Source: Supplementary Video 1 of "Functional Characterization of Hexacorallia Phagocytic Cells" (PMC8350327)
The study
The authors dissociate tissue of the stony coral Pocillopora damicornis and the sea anemone Nematostella vectensis into single cells, offer the cells beads, bacterial or fungal particles, damaged cells or dextran, and use flow cytometry and microscopy to test which cells take them up and how.

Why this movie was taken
It is a live view of P. damicornis cells from the bead assay, in which cells were incubated with green fluorescent carboxylated beads (1 or 4 µm in the study; the size used here is not stated). No inhibitor is mentioned. Single panel: grey is transmitted light, apparently DIC, with green fluorescence overlaid. Green marks the beads, but the large round Symbiodiniaceae algal cells (about 10 µm) are also green, which the authors attribute to autofluorescence. Other small particles in the medium are not identified. There is no clock or scale bar, and the frame interval is not stated.

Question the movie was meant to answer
Where are the beads relative to the coral cells, and how do the beads and the cells' shapes behave over time?

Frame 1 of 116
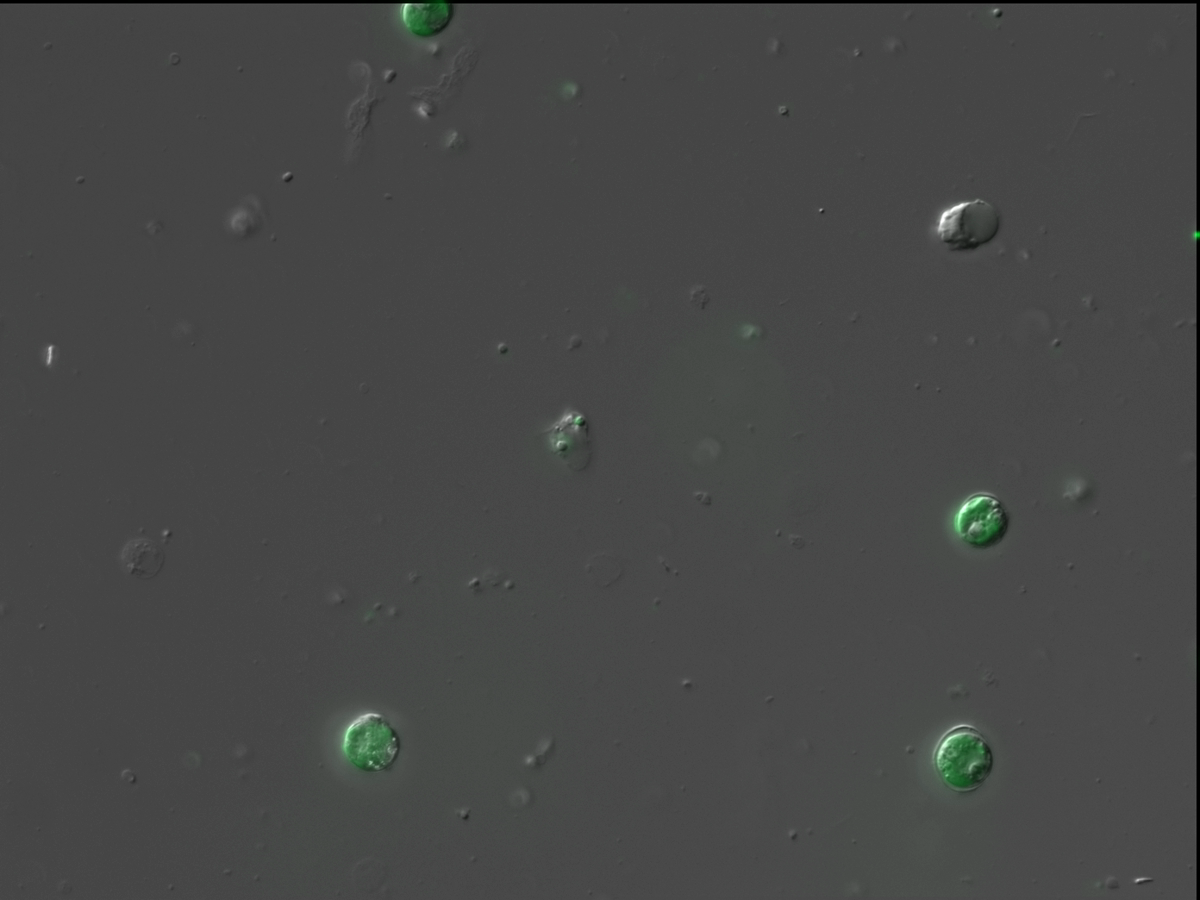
Pocillopora tissue has been broken into single cells, so any cell that captures a bead here does so alone, without its epithelium. In animal phagocytes generally, a particle binds surface receptors, actin pushes membrane around it, and the closed phagosome moves inward to fuse with lysosomes. Carboxylated beads cannot be digested, so they should persist as markers of where uptake has carried them. The movie asks whether such beads stay with a coral cell and travel with it as it changes shape.

One small cell near the centre is the likely phagocyte. It has a granular, refractile body with two bead signals in it and a thin, clear margin spreading to one side, probably a flattened lamella. Uptake or attachment therefore preceded this frame, but a single projected view cannot separate engulfed beads from beads stuck to the surface.

The large round cells are Symbiodiniaceae, whose autofluorescence fills the cell and does not report bead uptake. In the intact coral they live inside gastrodermal cells; the thin rim around some could be retained host cytoplasm or the algal wall. Another unlabelled cell holds a large smooth inclusion, perhaps a vacuole or a capsule, and carries no bead signal. Most surrounding particles also lack it, so they are probably debris or cell fragments.

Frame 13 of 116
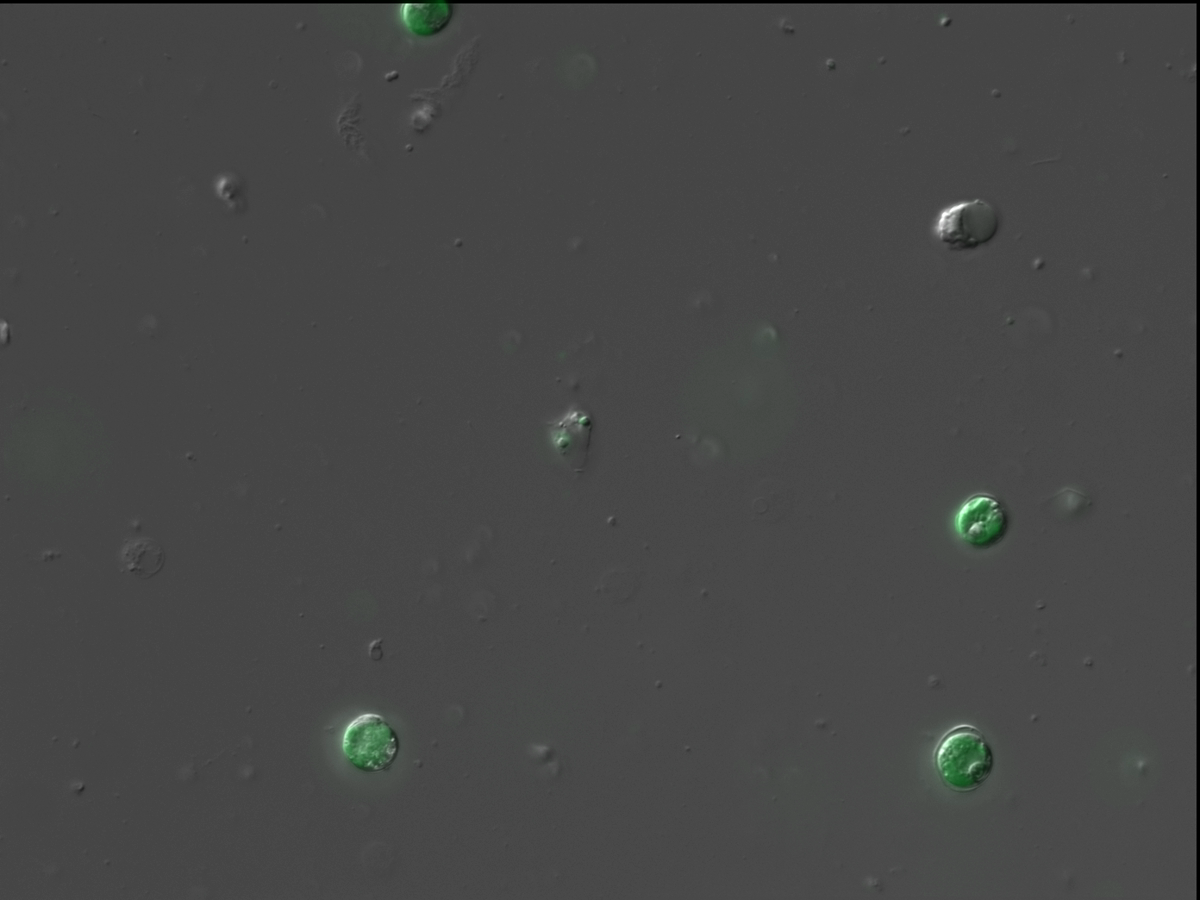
The bead-carrying cell is remodelling its clear margin while holding both beads in its granular body. The margin starts as a rounded lobe, lengthens away from the beads by about the middle of the interval, and then narrows to a straight-sided taper that ends in a short, bar-like foot. This is probably a thin, actin-rich lamella that pushes out, sticks at its tip and draws in along its flanks, although tilt or refocusing of so thin a sheet could exaggerate the taper. Dense actin networks generally exclude large organelles, which would explain why granules and beads stay out of it.

The two beads sit at different heights in or on the cell: the upper one is sharp while the lower one is spread into a disc, except at frame 2, where a brief focus shift reverses this. The body turns a little and creeps by under 2 µm (taking the algae as 10 µm across) before returning, while loose particles and blurred, probably free, beads drift past, so the cell is likely anchored to the glass. Bead spacing barely changes, which argues against chance overlap but still fits either engulfment or firm surface binding. The algae and the cell with the large inclusion keep their shape, so the remodelling is specific to this cell.

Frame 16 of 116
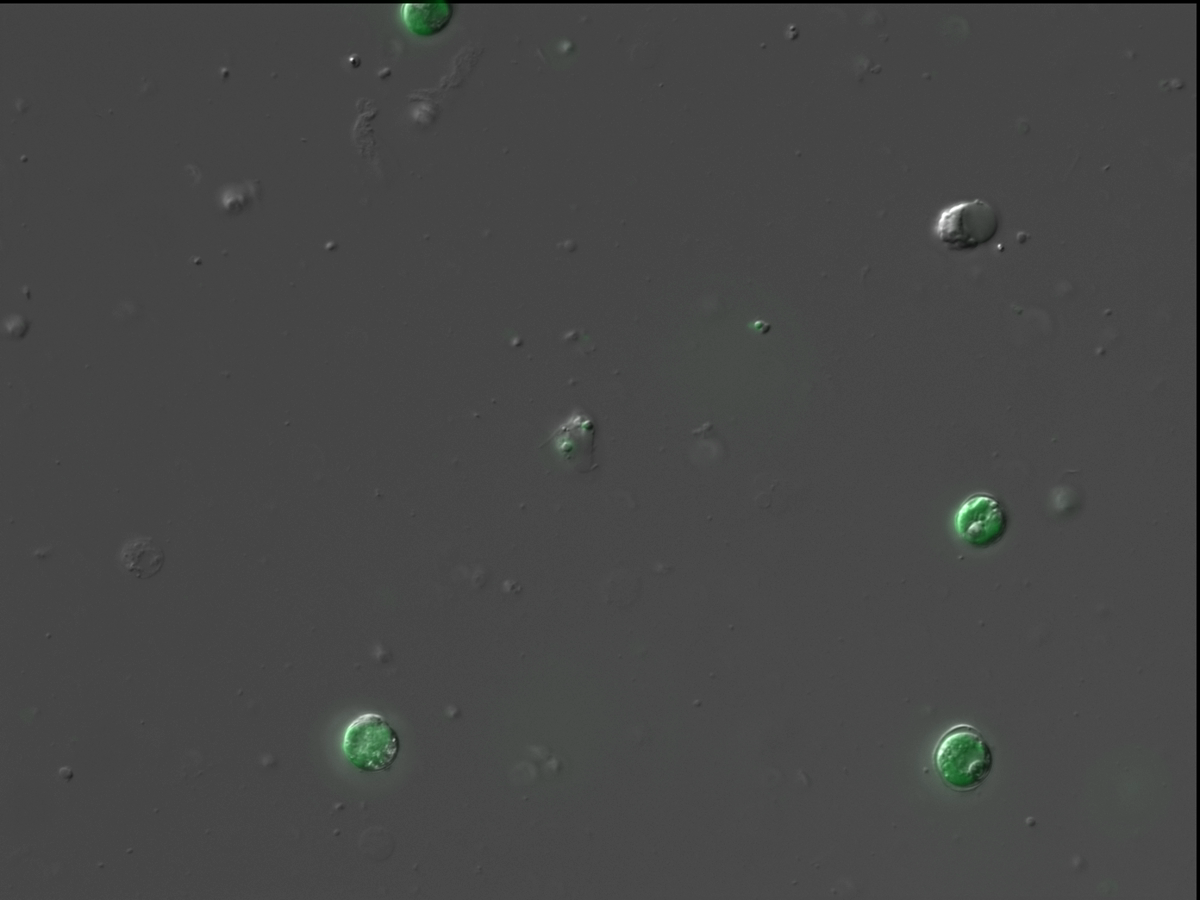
The bead-carrying cell keeps reshaping its thin margin while its granular body, with both beads, nearly stays in place. The taper loses its point: the far end becomes blunter and slightly shorter, one flank stays straight, and the small foot comes to lie at the corner where that flank ends. On the opposite side of the body a fine process that had been faint or out of view projects farthest at the end. This fits a lamella that is anchored at a few points, with its edge retracting between them. The process could be a filopodium, a retraction fibre left as membrane withdraws, or a cilium; its coming and going favours something that moves or leaves focus over a fixed fibre. The beads keep almost the same spacing, so the edge is remodelling without visibly separating them, and engulfment versus surface binding stays unresolved.

Nearby, a bead signal sharpens as its carrier drifts into focus, showing a small two-part particle rather than a spread cell. It may be a bead stuck to debris, a reminder that bead association alone does not prove phagocytosis.

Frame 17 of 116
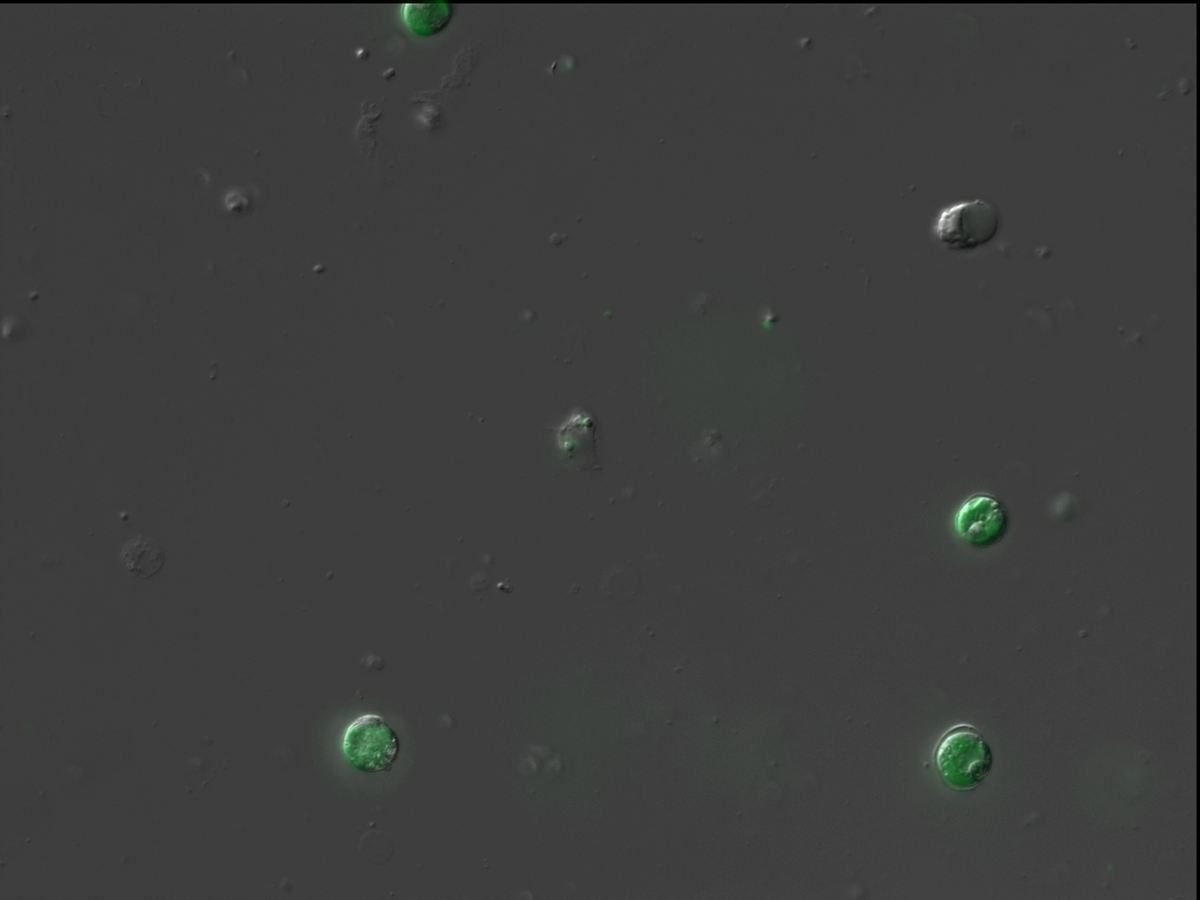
The bead-carrying cell keeps both beads as its outline changes again. Its granular material now forms more of an arc around a clear area, while the straight flank of the thin margin persists and ends in the same small foot, probably where the lamella still grips the glass. The fine process on the opposite side has swung from slanting to nearly level and looks shorter. A process that swings this far in one step is free along its length, so it is more likely a filopodium or cilium than a retraction fibre stretched to a fixed point. The line joining the beads turns by about 10–15° at constant spacing, and neither signal weakens measurably, so the body is probably turning slightly with its beads in or on it.

The small two-part particle nearby has turned, with its bead still attached, as expected for a bead stuck to freely tumbling debris. The algae keep their shape and internal structure; the darker background is a field-wide illumination change, not a cell response.

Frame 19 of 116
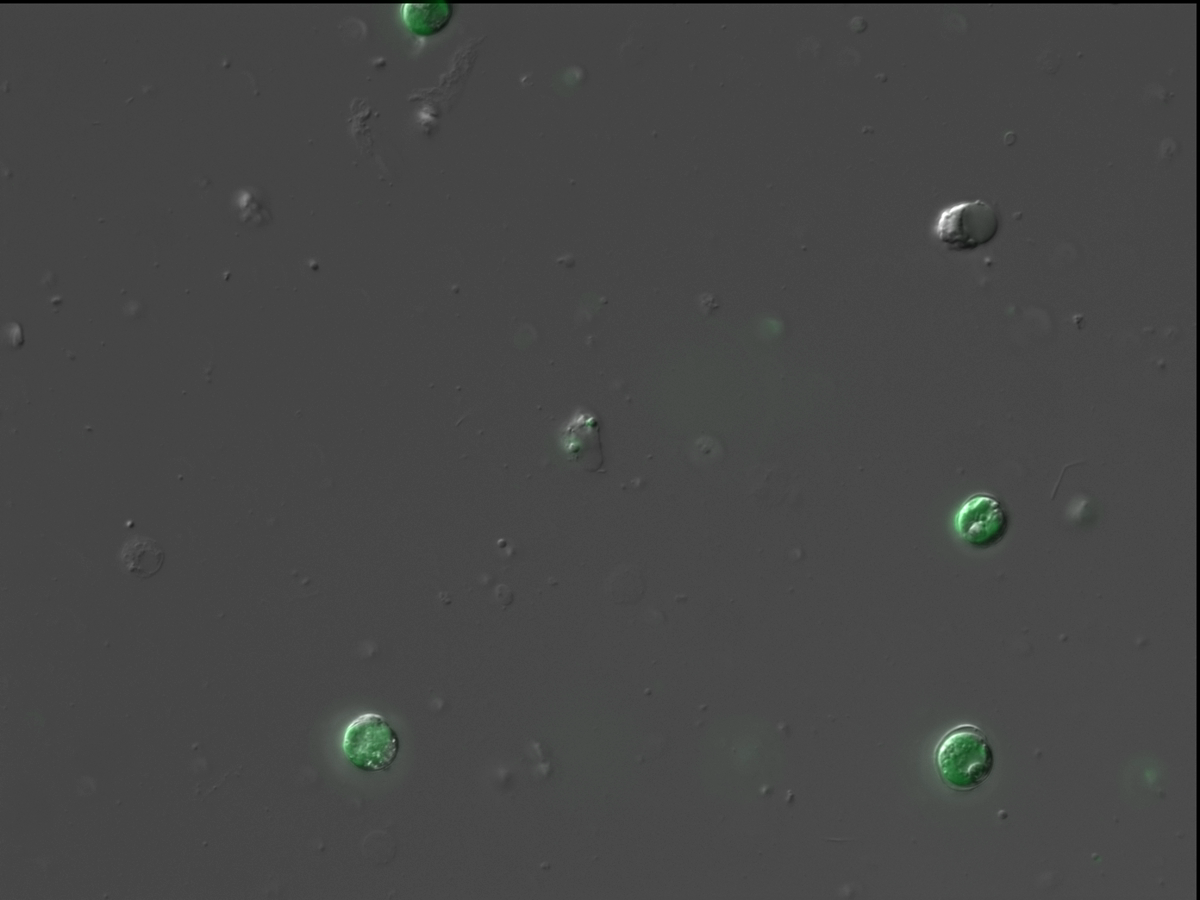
The bead-carrying cell is filling its thin margin out again beside an attachment that holds. The small foot at the end of the straight flank persists, and the edge between it and the body now bulges as a rounder lobe, probably because actin assembly is pushing the edge out next to an adhesion, although a change in focus could also make so thin a sheet's outline clearer. The granular body and both beads shift by about 1 µm toward the upper-bead side, the side where the foot lies, while the algae stay put. This is what a pull toward that adhesion would produce. The beads keep the same spacing, so they are moving with the cell; this supports firm association but still does not show whether they are inside it. The fine process on the opposite side is no longer distinct.

The two-part particle's bead signal blurs as it drifts out of focus, unlike the retained pair.

A thin filament now lies beside one alga, first nearly straight and then bent. It could be a cilium from a dissociated coral cell or a discharged nematocyst thread, and its bending may be passive. The algae themselves do not change.

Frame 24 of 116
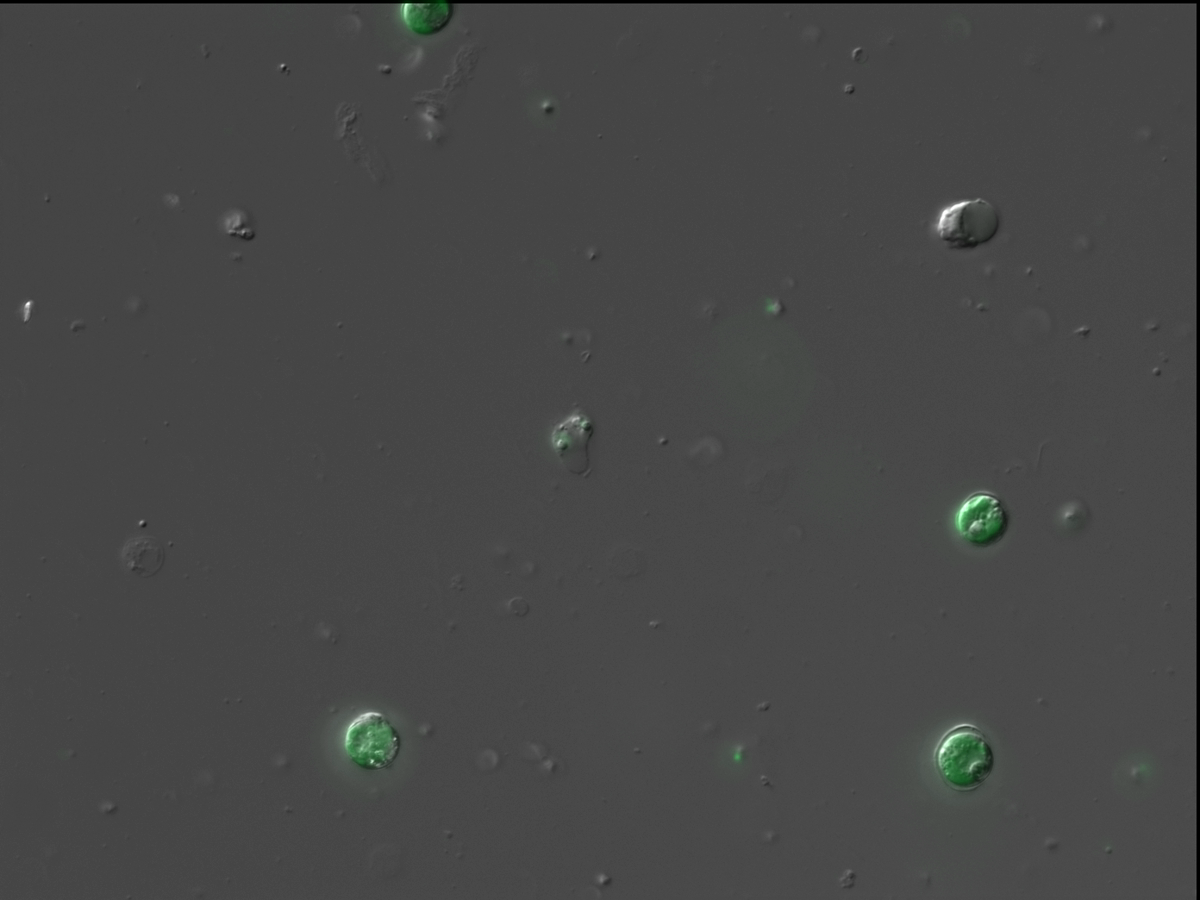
The bead-carrying cell is shifting its granular body back toward its lower-bead side while its thin margin narrows to a lobe that keeps its small foot at one corner. The lower bead moves about 2 µm and the upper one a little over 1 µm, gradually, while the neighbouring algae stay almost fixed, so this is cell movement rather than stage drift. It reverses the previous shift toward the foot. Cortical contraction could be pushing cytoplasm to the lower-bead side while the foot stays attached to the glass, but a protrusion there pulling the body along would look similar. There is still no clear sign of directed crawling.

Both beads remain, but the lower one moves farther, so the line joining them swings round while their spacing changes little. This fits beads carried by cytoplasm that is rearranging, though surface-bound beads on a turning cell would do the same. Engulfment is therefore still unproven.

Other bead signals sharpen as their small carriers drift into focus, but none joins the cell, so no new uptake is seen. The filament near the alga keeps changing shape, consistent with passive drift.

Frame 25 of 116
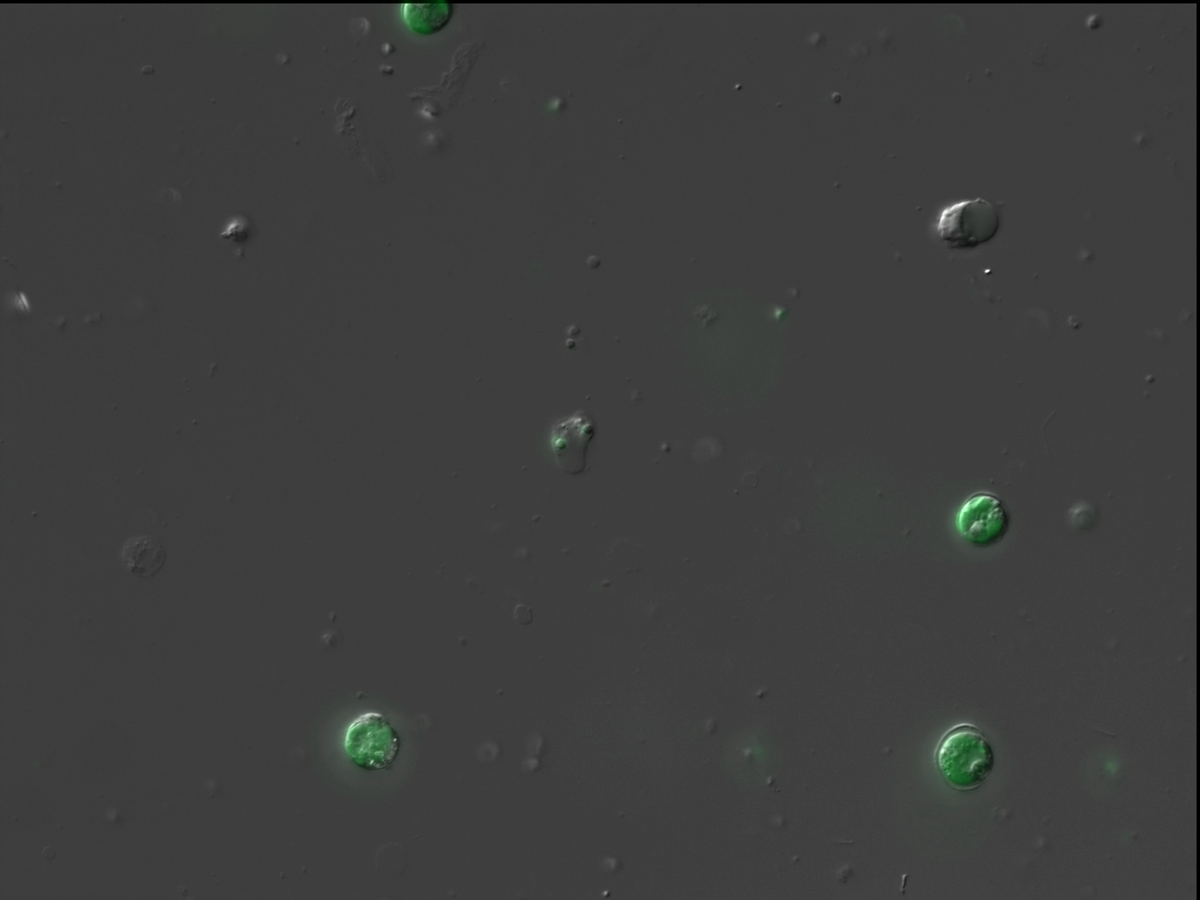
The bead-carrying cell loses the foot that had marked the corner of its clear lobe, and the lobe's edge becomes smooth and round. The adhesion proposed there has probably let go, leaving cortical tension to round the edge, though the foot could also have left focus. In the same step the body moves slightly and the line joining the beads turns by about 10°, chiefly because the upper bead swings down toward the level of the lower one. The lobe tip shifts toward the lower-bead side, away from the lost foot, as expected if tension is released there. The granules form an arc around a clear area that runs into the lobe, which fits a thin region from which organelles are largely excluded, though a vacuole could look similar. Bead spacing is unchanged, and whether the beads lie inside or on the cell remains unresolved.

Unattached bead signals behave differently: near the lower alga, one blurs while another brightens, as expected for small particles drifting through focus. The filament by the upper alga has almost left view, without any clear repeated beat. The algae keep their shape and internal structure, including the clear gap beneath the lower one's rim.

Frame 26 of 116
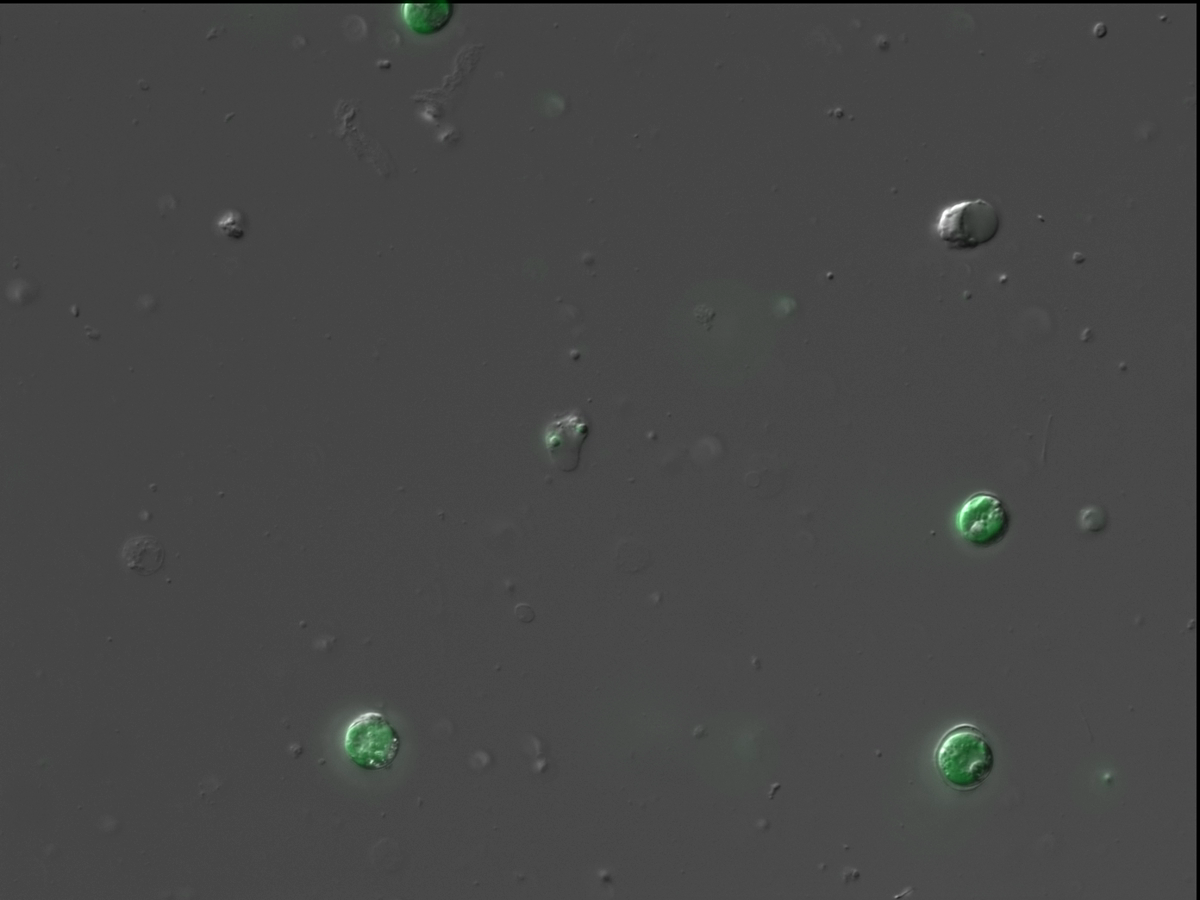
The bead-carrying cell moves as a unit toward its lower-bead side, continuing the shift that began when the lobe's foot disappeared. Granules, both beads and the tip of the clear lobe all move by about 1 µm while the algae and the large-inclusion cell stay put, which rules out stage drift. Because the lobe tip travels too, the lobe is probably not firmly fixed to the glass at this moment, as expected if its adhesion has released. Remaining attachments on the lower-bead side would then draw the cell over, as in slow amoeboid crawling, but a weakly attached cell nudged by flow would look much the same over one step.

The beads keep their spacing and nearly the same orientation and sit near opposite edges of the body, so they are carried with the cell, whether inside it or bound to its surface. Free bead signals nearby drift and change focus independently. The filament by the upper alga is nearly straight again, still without evidence of active beating.

